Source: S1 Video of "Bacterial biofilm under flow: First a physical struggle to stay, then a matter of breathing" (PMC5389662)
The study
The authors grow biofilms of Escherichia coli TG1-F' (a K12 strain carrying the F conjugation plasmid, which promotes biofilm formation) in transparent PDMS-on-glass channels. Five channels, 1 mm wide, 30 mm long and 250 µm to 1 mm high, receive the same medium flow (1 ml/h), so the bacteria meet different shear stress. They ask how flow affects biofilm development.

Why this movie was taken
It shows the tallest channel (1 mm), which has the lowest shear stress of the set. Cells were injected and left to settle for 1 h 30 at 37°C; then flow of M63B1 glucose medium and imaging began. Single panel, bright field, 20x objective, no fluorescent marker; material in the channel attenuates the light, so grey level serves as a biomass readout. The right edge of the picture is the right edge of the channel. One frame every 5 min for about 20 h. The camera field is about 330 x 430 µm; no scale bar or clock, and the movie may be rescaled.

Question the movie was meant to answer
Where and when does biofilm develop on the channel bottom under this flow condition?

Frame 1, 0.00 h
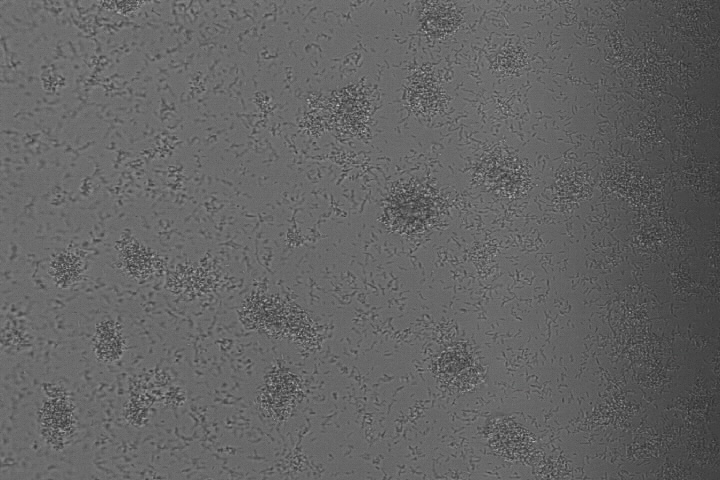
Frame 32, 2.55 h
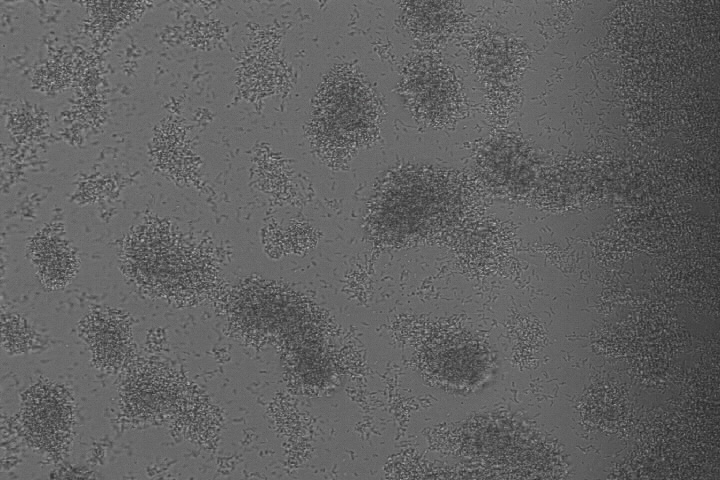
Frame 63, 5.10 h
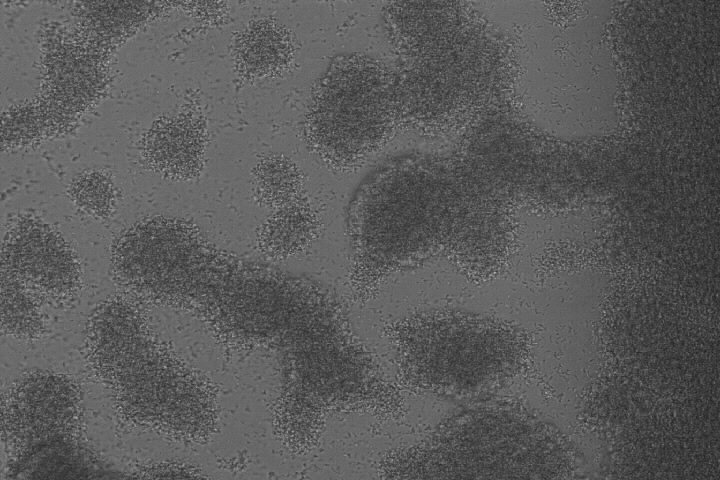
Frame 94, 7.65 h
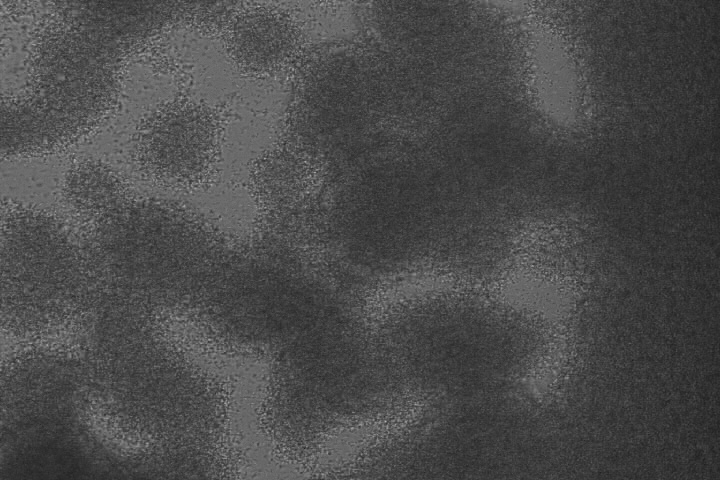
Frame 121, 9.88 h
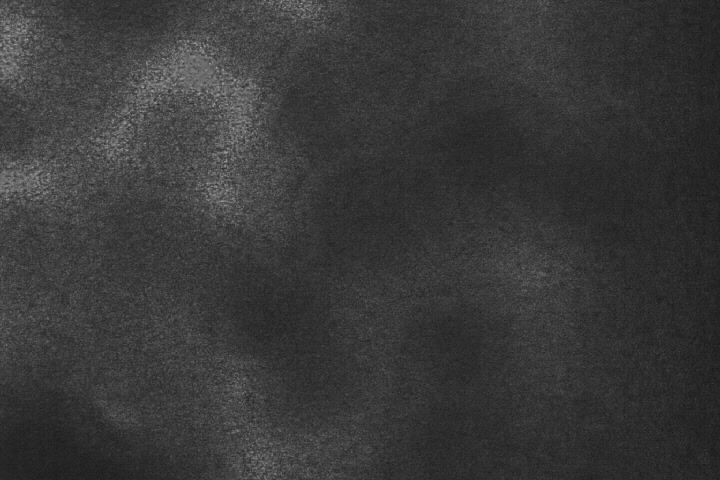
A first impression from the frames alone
Loose E. coli groups pass through strings, arcs and a ring around bare glass, then contract into compact colonies within tens of minutes. At 1.07-1.65 h the scattered rods form open strings and patches. By 2.22 h some enclose an oval of bare glass, which opens by 2.55 h and has collapsed into a dense column by 2.80 h. The small group nearby narrows from very roughly 40 to 27 µm between 2.22 and 2.55 h while becoming denser. Division cannot shrink a footprint, so cells must move closer together, pile up, or leave from the edges. A contracting, pilus-linked network (F-pili retract in other work) is one inference. Selective loss of peripheral cells under flow, or rolling up of a weakly attached raft, is also possible. The notes mention gathering but not these network intermediates or the shrinking footprint.

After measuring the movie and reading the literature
Loose bacteria gather into thickening clumps on glass
In slow flow, scattered E. coli on glass became scarcer between clumps that thickened, in three of three channels where clumps formed on open glass, but the 'shrinking' group was only a brief fluctuation and the 'ring' a passing gap between separate groups.

The tests that would name a cause could not be run: cells cannot be followed at 5 min, and no F-free, non-motile or no-flow movie exists. The two events offered as contraction did not hold up when measured.

The starting picture is real. Between about 1 and 3 h, scattered rods, strings and open patches on the 1 mm channel floor give way to compact groups, without splices or sustained drift.

The ring is a gap between four patches that were already separate. It opens as patches move, two line up as a column, and coverage there does not fall. The shrinking group dips 13-14% in area over 20 min, then exceeds its starting size within 10 min, perhaps by gaining cells. Among unmerged small groups in this movie only 4-6% of 20-min intervals show a loss above 20%, and the mean change is growth. Segmentation noise contributes to these fluctuations, so they do not by themselves show cell exchange.

The collective change is firmer. On a fixed grid, loose cells decreased between frames 10 and 40 in 12 of 12 windows here, 9 of 12 at 750 µm and 12 of 12 at 500 µm; every window darkened between frames 22 and 40. Covered area dipped and recovered in 7-10 of 12 windows here and 8-11 at 750 µm, but only 2-5 at 500 µm. This is therefore a result for two channels, one movie each, and a stricter group threshold shows a plateau. At 750 µm loose cells increased again after frame 28, possibly helped by out-of-focus halos. The two shallowest channels formed no groups on open glass.

Gathering by weakly attached cells, plus growth upward, is my preferred reading, and the authors' inference of soft adhesion fits it. Growth alone can account for the darkening. Washing away of loose cells may contribute: absorbance fell briefly in two selected windows. Pattern renewal between frames looked faster in loose groups, but overlapped with an early dense clump and lacked a working static control.

The source passages and figures opened describe settlement limits, growth and flow, not gathering. Gonococci gathering on glass, with a minimum in area fraction, is the nearest case. What remains new is an example in F-bearing E. coli, of modest interest. Single-cell imaging every few seconds, with and without F pili and flow, would decide.

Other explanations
1. Selective loss of loose or edge cells in flow: 0.2. For: loose fraction falls; brief absorbance falls in two windows. The shrinking group's absorbance (4330 at f28, 3857 at f32) lies within its scatter of 3562-5247, so loss is neither shown nor excluded. Against: every fixed window darkens f22-f40, though growth could mask loss.
2. Contracting pilus-linked network: 0.08 for the named events. For: F strain and compact end state. Against: neither named event is a sustained contraction (2 of 2) and few groups shrink. Brief contraction between frames, or pilus help in gathering, is not excluded.
3. Raft rolled up by flow: 0.04. One whole clump does appear and move in S3, f8-14; no fold seen at the named site.
4. Measurement artefact for the coverage dip: 0.08. Texture depends on focus and thickness, and late halos raise it; the test takes the largest dip and has no noise null. Against: same sign at three thresholds in S1 and S2 and visible emptying of the glass.

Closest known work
PMC4565587 (passages opened), nearest: N. gonorrhoeae gathers on glass or plastic into round microcolonies within about 2.5 h, and area fraction passes a minimum as colonies become three-dimensional. Same: gathering, and in S1 and S2 a coverage dip. Differs: type IV pili with a pilus-free control and slow growth; here F-bearing E. coli, flow, irregular groups, no control. Left as new: only the example in this strain and setting. PMC9307998 (passages opened): motile versus nonmotile E. coli biofilm in a millifluidic channel; the passages returned treat settling and trajectories, not gathering. PMC5056481 (abstract opening only): E. coli autoaggregation needs motility, enhanced by AI-2 chemotaxis. PMC5371073 (abstract opening only): F pili promote cell-cell interaction and mature biofilm.

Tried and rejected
A low threshold with wide smoothing merged the field into one network. Tracking of the column, and of the lower-left group after f26, merged with neighbours and was dropped. The small group's height change by eye, about 35 to 25 um, is replaced by area. Coverage dips were first measured in hand-picked windows; the fixed grid removed the claim of a minimum in three channels. At a higher texture threshold S1 whole-view group coverage shows a plateau, not a dip (0.424 f28, 0.431 f32, 0.434 f42). The S4 static control for texture correlation failed. Positive case: the same measures detect the visible gathering in lower S3, loose fraction 0.207 to 0.061 and group coverage 0.187 to 0.444, f26-58.

